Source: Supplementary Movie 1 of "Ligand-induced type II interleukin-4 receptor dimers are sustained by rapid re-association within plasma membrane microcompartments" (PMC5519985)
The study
The authors use artificial membranes and living cells to study how the two receptor subunits, IL-4Rα and IL-13Rα1, behave with IL-4, IL-13 and engineered IL-4 variants that bind IL-13Rα1 with different strengths.

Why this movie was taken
It belongs to the cell-free tests. Both subunits, cut off after the transmembrane helix, were made in HEK 293T cells, labelled with dyes (IL-4Rα with DY547, IL-13Rα1 with DY647), and put at low density into a polymer-supported lipid membrane. Single molecules were imaged by dual-colour TIRF microscopy. The ligand is KFR, an IL-4 variant with raised affinity for IL-13Rα1. Six panels show different KFR concentrations: top row w/o (presumably no ligand), 10 pM, 100 pM; bottom row 1 nM, 10 nM, 100 nM. Magenta lines are co-trajectories, meaning paths of the two subunits tracked together; the colours of the raw spots are not stated. The printed clock runs from 0 to 2028 ms. Scale bar 2 µm.

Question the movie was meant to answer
Do the two subunits move together in the membrane, and does this depend on KFR concentration?

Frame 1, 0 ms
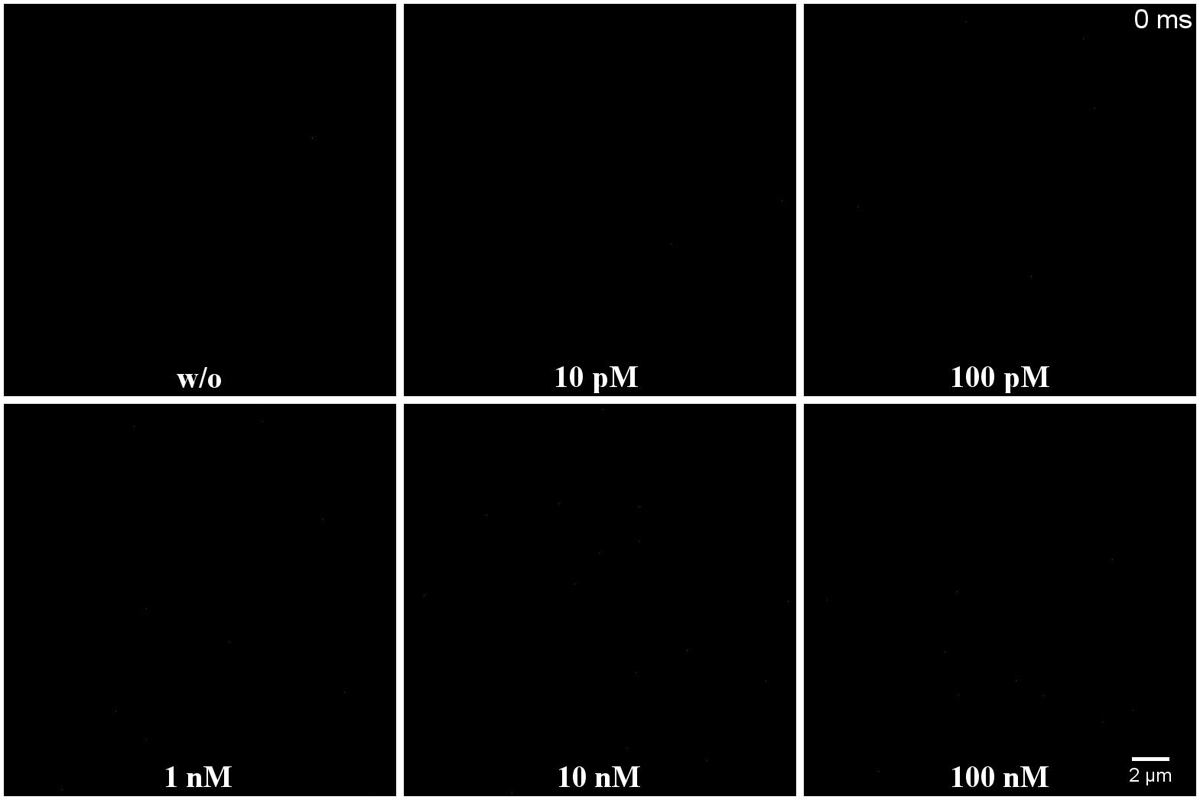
The type II IL-4 receptor is assembled by its ligand. From other work, IL-4 first binds IL-4Rα tightly, with a dissociation constant of about 0.1–0.2 nM, and this complex then captures IL-13Rα1, which grips wild-type IL-4 only weakly, near 1 µM in solution [PMC1479839]. In cells, pairing brings together the JAK-family kinases bound to the subunits' tails and leads to STAT6 activation. Here both subunits end after the transmembrane helix and sit in an artificial bilayer, so kinases, cytoskeleton and endocytosis cannot hold them together. Lasting joint movement should therefore reflect mainly ligand bridging, or any intrinsic affinity between the ectodomains and helices.

KFR should stabilise the second step through its stronger grip on IL-13Rα1. More KFR should then yield more pairs until IL-4Rα is occupied. A large excess could reduce pairing, if separate KFR molecules occupy each subunit.

At 0 ms, no path has yet built up. Only faint, isolated points are visible: one without ligand, two at 10 pM, five at 100 pM, and roughly ten to fifteen per panel from 1 to 100 nM. If they mark paired subunits, ligand-dependent pairing was already established before recording, but they could also be single receptors at differing densities. One frame cannot separate true pairs from chance overlap; sustained joint movement is the test.

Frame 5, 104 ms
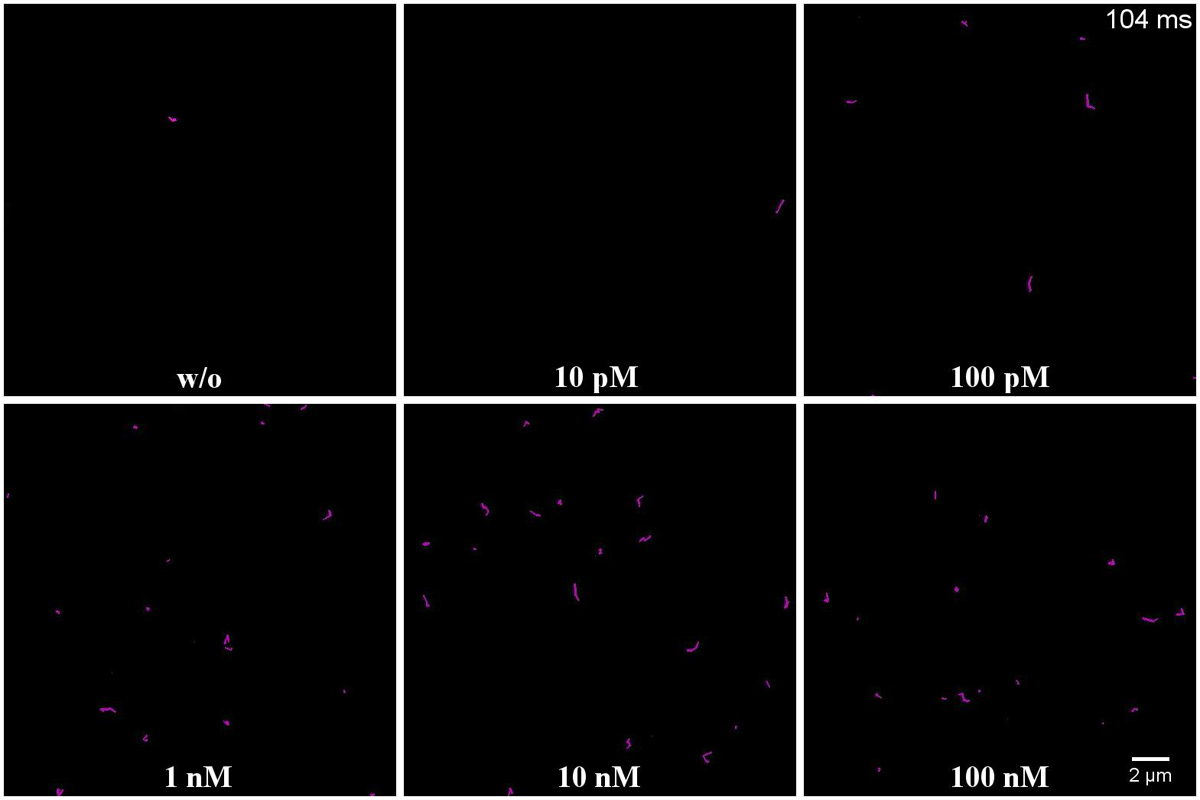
KFR appears to hold IL-4Rα and IL-13Rα1 together while the pair diffuses as one body. Most of the faint points at 0 ms have grown into joint paths, so they were largely the starts of co-trajectories, not single receptors as I had allowed. In about 100 ms some pairs cover almost 1 µm along bent paths, while others stay within a few tenths, a spread expected from random diffusion in a fluid bilayer.

Only one joint path remains without ligand and one at 10 pM, against about five at 100 pM and roughly fifteen to twenty from 1 to 100 nM. This favours ligand bridging over strong intrinsic affinity, although total receptor density is not shown. There is no clear loss of pairs at 100 nM, so excess KFR is not yet visibly splitting them.

One early path in each of the two sparsest panels has ended, which could mean chance co-diffusion, dissociation, bleaching or lost tracking. New paths in the nanomolar panels need not be new binding.

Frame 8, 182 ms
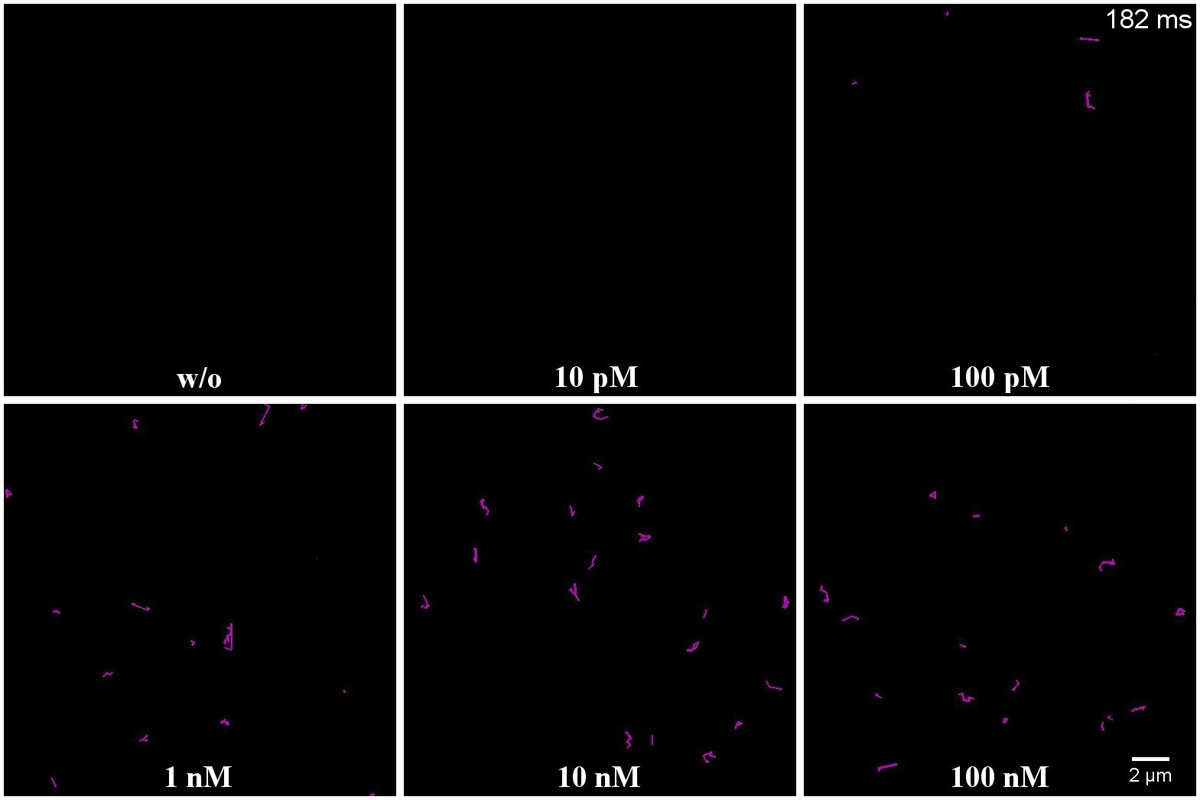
The KFR-bridged pairs outlast this interval at nanomolar ligand, while joint movement without ligand and at 10 pM has stopped. The last co-trajectory without KFR ended by 130 ms and the one at 10 pM by 156 ms. At 100 pM two of about five paths survive. At 10 nM roughly two-thirds or more persist to 182 ms, many still lengthening, and about thirteen to eighteen paths remain in each nanomolar panel.

A bridged pair's own dissociation rate should not depend on how much KFR is in solution. The brief paths in the sparsest panels are therefore probably chance co-diffusion, though numbers are tiny. Bleaching and lost tracking should affect every panel, and probably explain some of the nanomolar turnover.

Most pairs make short, bent, random-walk steps. At 1 nM, two jumps of over 1 µm in one 26 ms step look too fast for such diffusion. Each starts from a path that had stopped growing and lands on the position of a neighbouring path, so the tracker has probably switched between pairs. Pairing at 100 nM still shows no clear collapse.

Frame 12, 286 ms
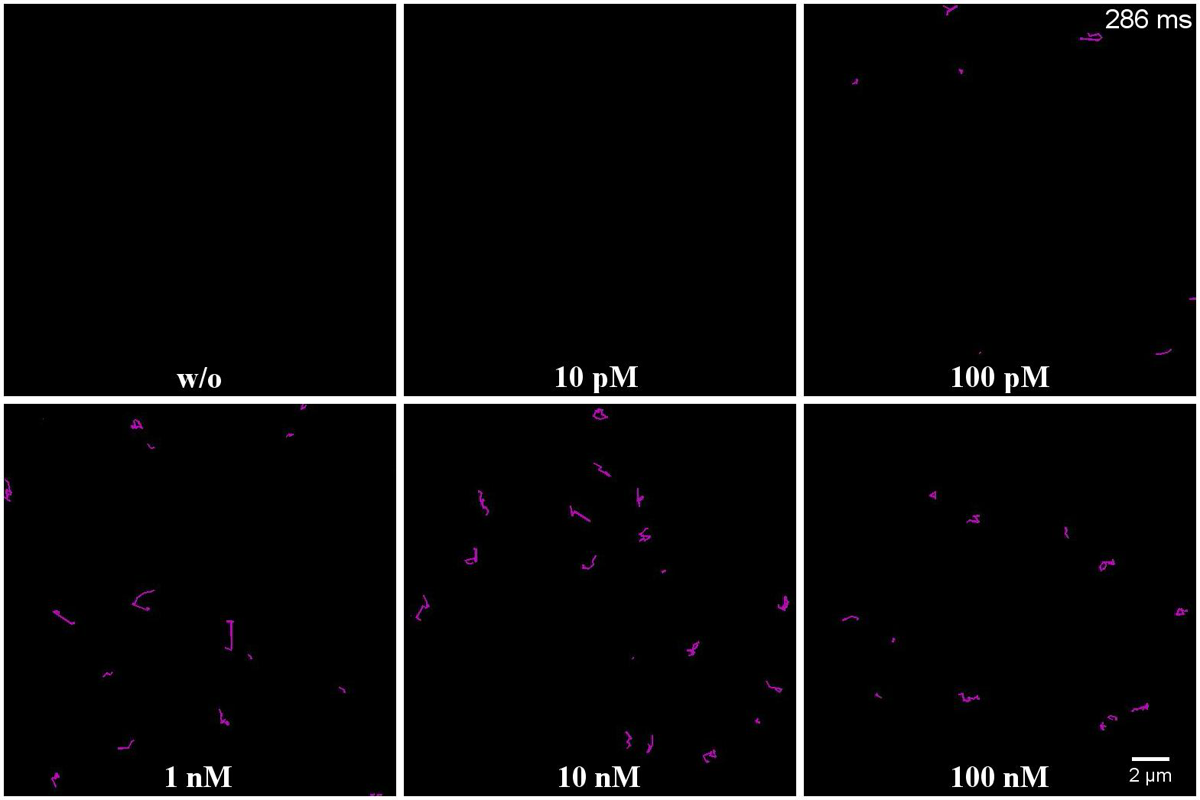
KFR-bridged pairs keep diffusing together at nanomolar ligand, and joint movement is still absent without KFR and at 10 pM. At 10 nM about 15 of 18 pairs persist through this 104 ms. At 1 nM losses are roughly replaced. At 100 nM 11 of about 16 survive with one clear new path, a dip too small to show that excess KFR is splitting pairs.

At 100 pM one long path ends by 260 ms, but about three others start, leaving six or seven. Pairing there therefore has not simply died away: KFR probably bridges a minority of receptors, with pairs continually entering view or being newly detected, and perhaps re-forming.

One pair at 1 nM and one at 10 nM show no visible path growth for several frames, then gain over 1 µm in one step. No neighbouring path lies where they land, so here the tracker has probably bridged missed detections and that distance accumulated over longer than 26 ms. The two earlier jumps at 1 nM remain better explained by switching, because a neighbouring path disappeared or was absorbed as each one landed.

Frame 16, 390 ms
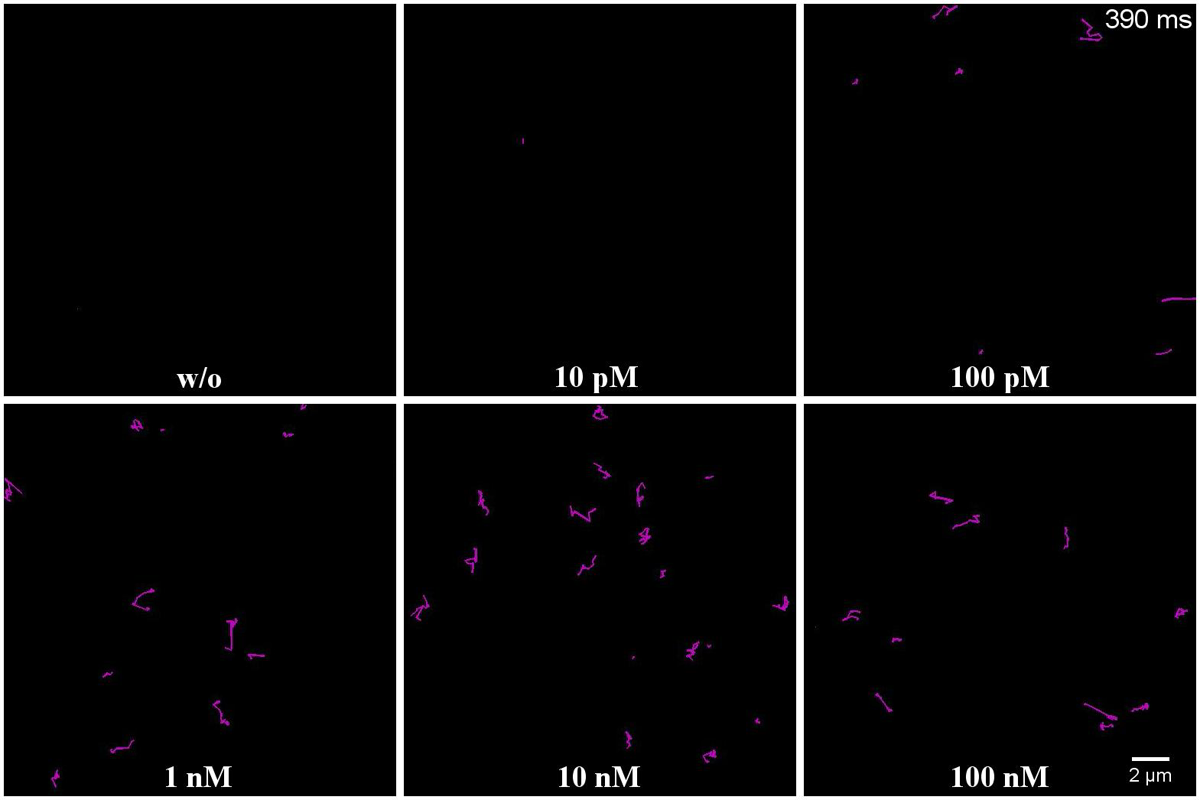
KFR seems to set how many IL-4Rα and IL-13Rα1 subunits are paired, more than how long each pair lasts. All seven or so 100 pM paths survive these 104 ms, like about 16 of 18 at 10 nM, 10 of 12 at 100 nM and 11 of 15 at 1 nM. The early losses at 100 pM therefore need not mean weaker pairs. One of its pairs diffuses in across the field's edge, extending almost 2 µm inward, so some gains reflect movement rather than new binding.

The 100 nM panel now holds fewer pairs than 10 nM. Excess KFR could block re-pairing of separated subunits, but bleaching or lower receptor density would look the same.

Without KFR, one faint point appears; at 10 pM, one very short path does, too brief to tell binding from chance.

At 100 nM, one path gains about 1.5 µm in a single step, probably too far for free diffusion in 26 ms. It ends away from every neighbouring path, so missed detections are as likely as misassignment there.

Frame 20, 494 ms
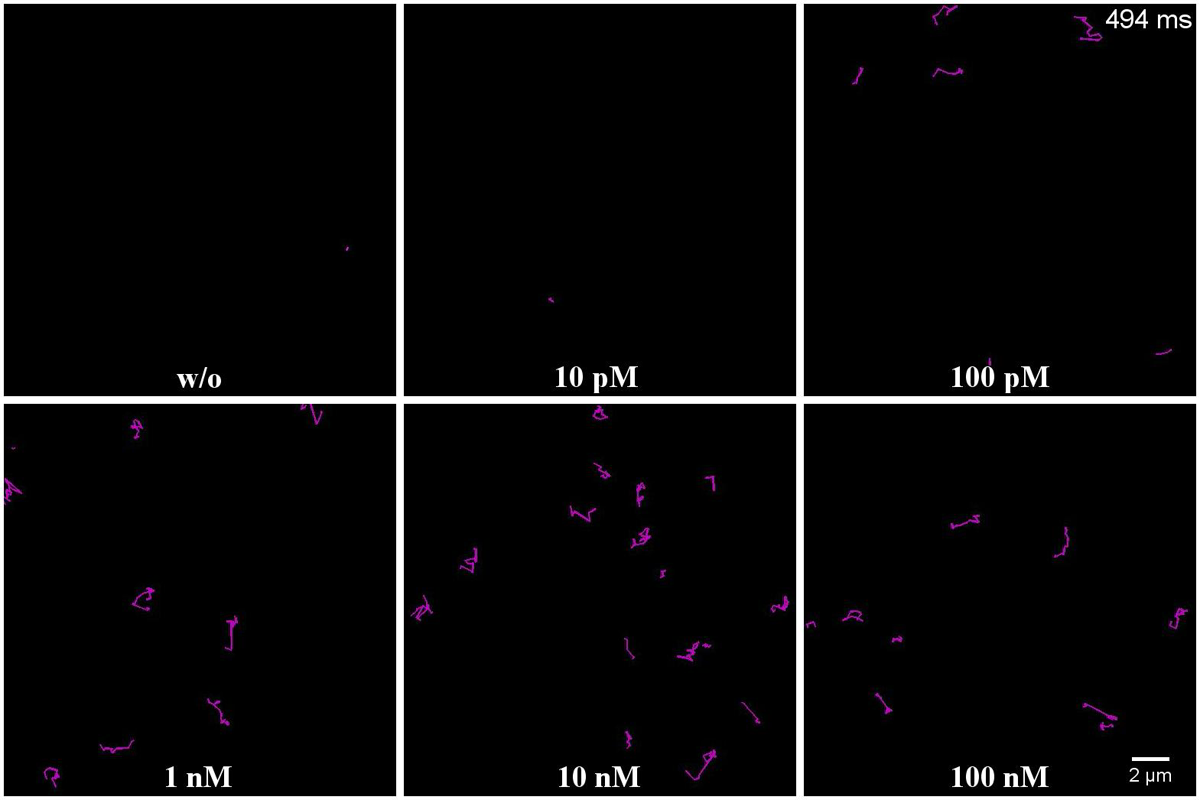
KFR-bridged IL-4Rα/IL-13Rα1 pairs keep diffusing together, while contacts at the lowest doses stay fleeting. Without KFR, the faint point becomes a short joint path but vanishes by 468 ms, when another starts far away; 10 pM shows the same replacement. Such isolated meetings look more like chance co-diffusion than intrinsic affinity, though brief binding remains possible.

At 100 pM five of seven paths survive. The pair that came in across the field's edge is lost again, and another path ends just as a new one starts about 0.6 µm away, probably the same pair re-detected. KFR therefore still appears to control pair number more than lifetime there. About 16 of 18 persist at 10 nM, several lengthening, and 8 of 10 at 100 nM, where a faint point has also become a short path.

At 1 nM only about 8 of 12 survive, and the four lost paths were all short; some may have been chance encounters. With 1 and 100 nM now similarly sparse, the 100 nM decline no longer points specifically to excess KFR. Bleaching, receptor density or small-number fluctuation could explain both.

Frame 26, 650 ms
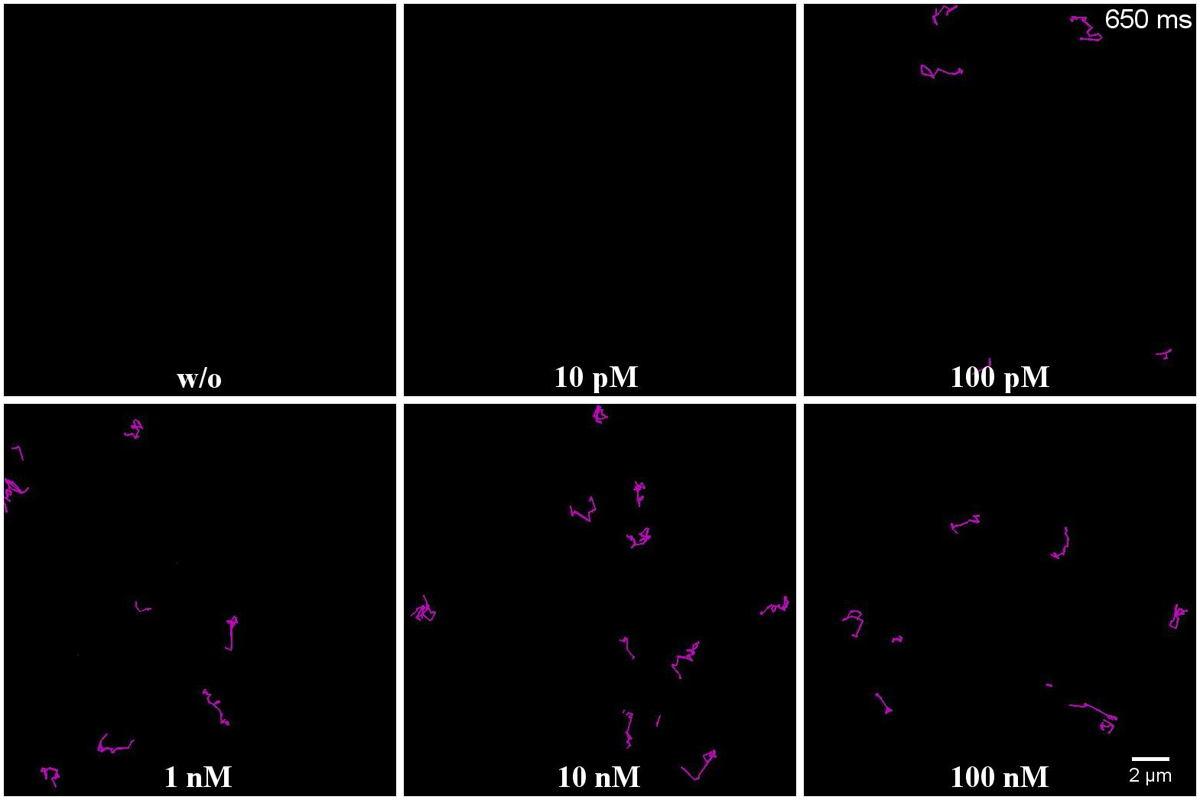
KFR-bridged pairs still diffuse together at 100 pM and above, while the isolated contacts at lower doses prove brief. Joint movement at 10 pM ends by 520 ms and without KFR by 546 ms, with no replacement in either panel, so chance co-diffusion remains the likelier reading.

At 10 nM only about 10 of 16 paths survive, and several of those lost were long, sustained pairs. Dissociation, bleaching of either dye or tracking loss could end them. In one case two pairs nearly meet at 624 ms before one path vanishes, which favours tracking loss there.

About eight of nine paths persist at 100 nM, the one lost lying at the field edge, and five of six at 100 pM. This weakens any case for excess KFR splitting pairs, and the nanomolar panels are now more alike. Persistence is not the same as continued co-movement, however: two of the 100 nM paths add no step throughout this interval, so those subunits may be undetected, or even apart, for part of it.

At 1 nM, one long path ends by 572 ms as a short one starts almost where it stood. This could be re-pairing, but interrupted tracking of one intact pair is simpler.

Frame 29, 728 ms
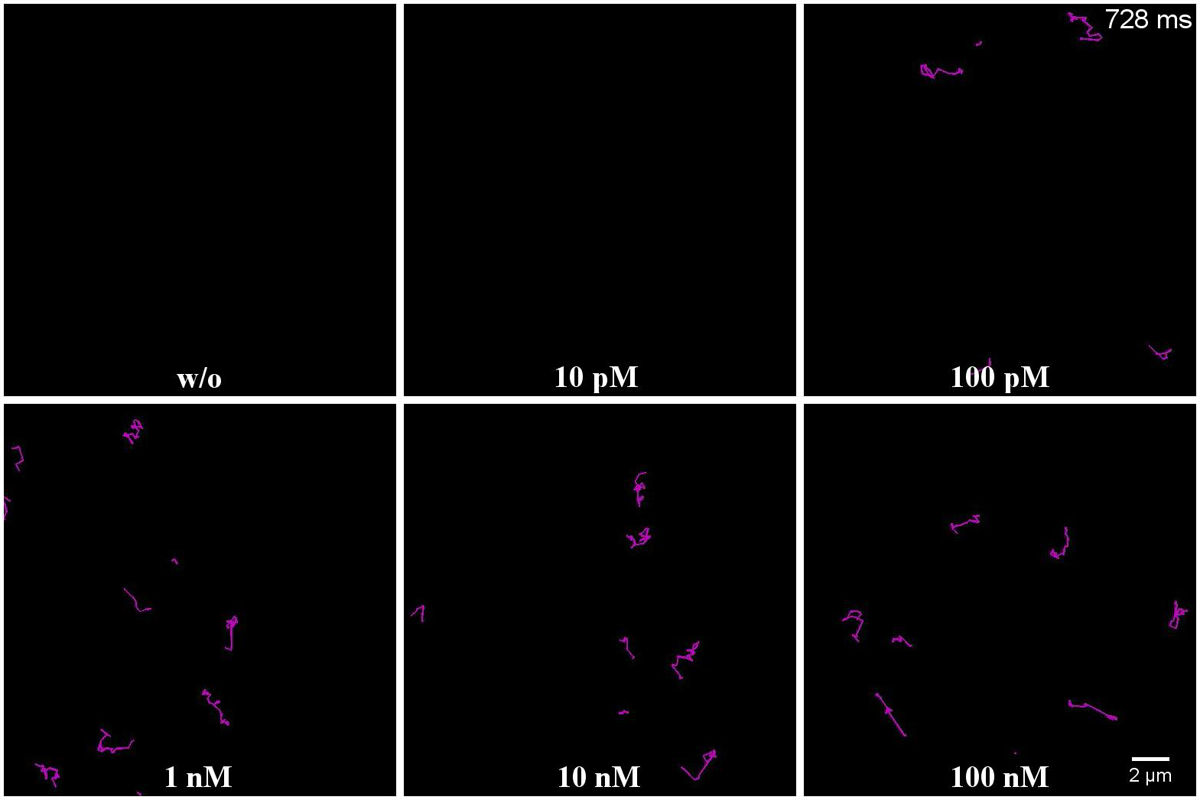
KFR-bridged pairs keep diffusing together from 100 pM upward, but 10 nM loses about half of its joint paths without comparable replacement. Four end together by 676 ms and two more by 728 ms, leaving seven. At constant KFR, pairing near equilibrium should replace separated pairs, so this net fall probably reflects bleaching or tracking loss more than unbinding. Two lost paths lay near the field edge, where pairs can also diffuse out.

Some endings are probably handovers. Where two long paths stop at 10 nM, short ones persist or begin beside them, and the same occurs at the 1 nM edge. One intact pair re-detected fits, though neighbouring pairs could too.

About seven of eight paths persist at 1 nM, where a faint point becomes a short path, seven of nine at 100 nM and four of five at 100 pM. At 100 nM, the two paths that had stood still both move again at 702 ms, one by about 1.5 µm in a single step. That distance suits about 200 ms of diffusion better than 26 ms, so each pair was probably missed for a while and then found together again. All three nanomolar panels now hold similar numbers, so excess KFR still shows no distinct effect. Without KFR and at 10 pM, no pairing appears.

